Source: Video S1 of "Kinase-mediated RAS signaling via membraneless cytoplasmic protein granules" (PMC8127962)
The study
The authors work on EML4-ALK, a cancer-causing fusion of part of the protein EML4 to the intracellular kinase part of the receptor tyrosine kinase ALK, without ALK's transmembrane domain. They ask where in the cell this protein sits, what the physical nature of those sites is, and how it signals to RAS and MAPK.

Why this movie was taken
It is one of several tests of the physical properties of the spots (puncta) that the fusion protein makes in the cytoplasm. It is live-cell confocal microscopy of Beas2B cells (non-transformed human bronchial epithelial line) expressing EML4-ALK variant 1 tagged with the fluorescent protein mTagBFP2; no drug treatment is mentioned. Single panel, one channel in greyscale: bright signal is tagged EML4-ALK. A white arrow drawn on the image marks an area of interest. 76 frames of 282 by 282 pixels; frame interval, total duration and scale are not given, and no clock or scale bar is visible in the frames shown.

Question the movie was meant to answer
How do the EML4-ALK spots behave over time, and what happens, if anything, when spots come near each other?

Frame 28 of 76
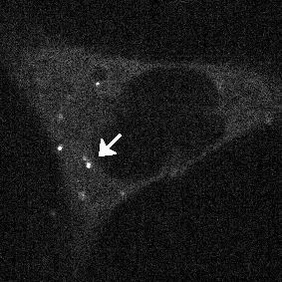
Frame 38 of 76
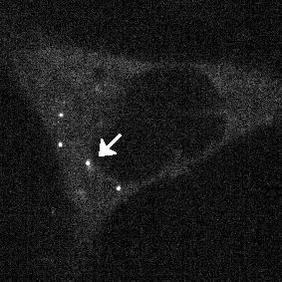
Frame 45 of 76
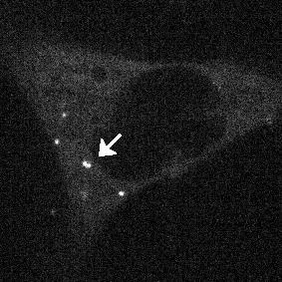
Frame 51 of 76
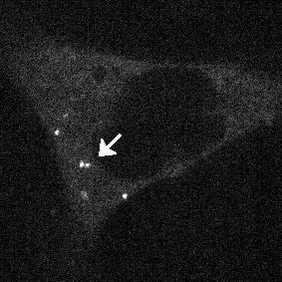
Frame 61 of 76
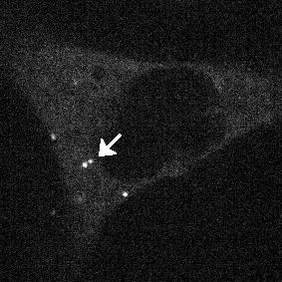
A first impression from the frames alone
The pair may be a linked dumbbell tumbling in three dimensions, so that 'merging' is partly projection. Seen: the two puncta start well apart (frame 1). From about frame 22 they never separate by much more than half that distance, while the line joining them swings repeatedly. Single-looking stages (about frames 33, 39-41, 69) alternate with two clear bodies (frames 52, 63, 71, 76). In several close stages one member is sharp and the other a haze, and these roles switch (frames 20-22, 26-28, 37, 54-58). Inference: a flexible link or shared tether of limited length, viewed as it tilts, would give the capped spacing, swinging line and traded focus without repeated fusion and fission. The link might have formed at about frame 22, when the pair stopped separating widely. Weak adhesion or a confined pocket remain alternatives.

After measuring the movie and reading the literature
Two cancer-protein granules meet; a link is unproven
In the one pair filmed, two EML4-ALK granules come together and then stay within about half their starting distance without lasting merger, but how they move does not show a link, and separate confinement, a slack tether or weak sticking cannot be fully told apart.

EML4-ALK granules wander through this cell's cytoplasm, and the arrowed two come together. The first reader saw that after about frame 22 they stay near while the line between them swings and each in turn goes hazy. That is real: spacing falls from about 18 px to 4.9 px, then stays at or below 9.8 px in 55 of 55 fitted frames, 40 of them strictly resolved. The line swings through about 136 degrees and the hazy role changes hands. This is one pair in one cell.

Whether a link causes it cannot be decided. The tests that would settle it, three-dimensional spacing, more pairs and loss of microtubules or actin, are not available. Some evidence favours coupling. On meeting, relative motion falls about fourfold (lag-8 MSD 61 to 16 px2) while the midpoint moves as before, and two lone granules do not slow. Spacing varies less than in 91% of time-shifted versions, or 70% after allowing for resolution. Light in the gap exceeds all controls in 4 of 6 wide-gap frames, though not in the two widest.

More evidence fits two independent granules. A taut link should make relative motion smaller than the sum of the separate motions; over lags 1 to 20 the ratio is 0.91-1.17, inside the range of five comparison pairs. Shifting one track in time does not let the spacing grow. The early fall may simply mark the end of an approach in opposed directions. Confinement could supply the cap: simulated independent confined granules stay this close in about half or more of runs, free ones in 4%. But only one of two lone granules is so confined; as false partners, D reproduces the cap in 4 of 6 mean-aligned and 1 of 6 start-aligned trials, and C in none. No model tried matches all spacing statistics well.

A stiff tumbling dumbbell is unlikely: both members are sharp in 27 of 55 frames, at spacings from 2 to 10 px. Hazing also happens before the granules meet, so it is ordinary movement in depth.

The paper already states that granules in this video touch without fusion or fission, and its hexanediol, SIM and FRAP panels support solid-like material. Another group calls variant 1 foci solid; a third reports fusion in HeLa cells. That single-looking stages are partly overlap supports the authors. Separate confinement is my preferred cause, at about 65%; a slack tether or weak sticking remains open.

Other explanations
SLACK TETHER OF ABOUT 10 PX OR MORE (about 15%). For: the cap; the drop in relative motion on meeting; narrow spread; light in the gap. In frames wider than 7.5 px the mid-gap excess beats every control position in 4 of 6 (28, 62, 65, 72), but not in the two widest (63, 64); mean mid minus control 8.9 +/- 4.6, against 5.6 +/- 2.8 before meeting (n=12) and -6.1 +/- 3.1 at 5.8-7.5 px (n=12). Against: summed-motion and time-shift tests; an otherwise free tethered pair fits poorly (time-shift 0.78; simulated 5-95% 0-0.57). With confinement added, it is not distinguishable from no tether.
WEAK REVERSIBLE STICKING (about 15%). For: drop in relative motion, frequent close spacing. Against: gaps open to 9.8 px; mean spacing is not reduced relative to shifted tracks.
RIGID DUMBBELL (about 3%). For: traded focus; the larger spot width rises as spacing falls (rho -0.45, p 0.0006), though overlap can cause that. Its simulated lag-1 ratio (5-95% 0.63-0.95) just includes the observed 0.94. Against: 27 of 55 frames show both members sharp, at 2.1-9.8 px; 5 of the 13 frames below 4 px are among them, 3 of these strictly resolved (31, 68, 70). This argument assumes the optical section is thinner than the dumbbell, which is unmeasured. Flux ratio is not significantly related to spacing (rho -0.20, p 0.15). Simulated rigid links rarely or never match the time-shift result.
REPEATED FUSION AND FISSION (about 2%). Against: two bodies re-emerge after 5 of 5 unresolved episodes. Brief fusion inside those episodes cannot be excluded from these images.

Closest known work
PMC8127962 (source, opened by passages): nearest; same movie, contact without fusion or fission. Left over: spacing and coupling measurements of 1 pair, which do not establish a mechanism.
PMC8647013 (opened by passages): EML4-ALK V3 foci merge and split; V1 foci move smoothly at about 0.3 um/s and behave as solid granules. Agrees for V1; no pair analysis seen.
PMC8113584 (opened by passages): GFP-EML4-ALK V1 reported to fuse in HeLa cells; opposite result in another cell type and tag, with low FRAP exchange.
PMC12262303 (opened by passages): DCP1A condensates under hyperosmotic stress are sub-diffusive through ER attachment; precedent for restraint of single condensates, different protein and condition.
PMC11531495 (opened by keywords): EML4-ALK signalling; no pair dynamics in the passages returned.
PMC8811844 (abstract in search only, not opened): arrested coalescence of FUS LC condensates.

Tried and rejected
Rigid link: disfavoured by frames with both sharp at 2-10 px and by the time-shift test. Bridge: excess in 4 of 6 wide gaps, absent in the two widest, overall similar to pre-meeting frames; inconclusive. Orientation kept across single-looking stages: changes of -3, -50, -22 and -24 deg, known only modulo 180, not diagnostic. Total brightness as a depth-overlap test: not used, spots clip at 255. Drift and bleaching: too small. My first version said a false partner 'produces similar spacing limits'; that holds for D in some alignments and never for C, so the claim is narrowed.

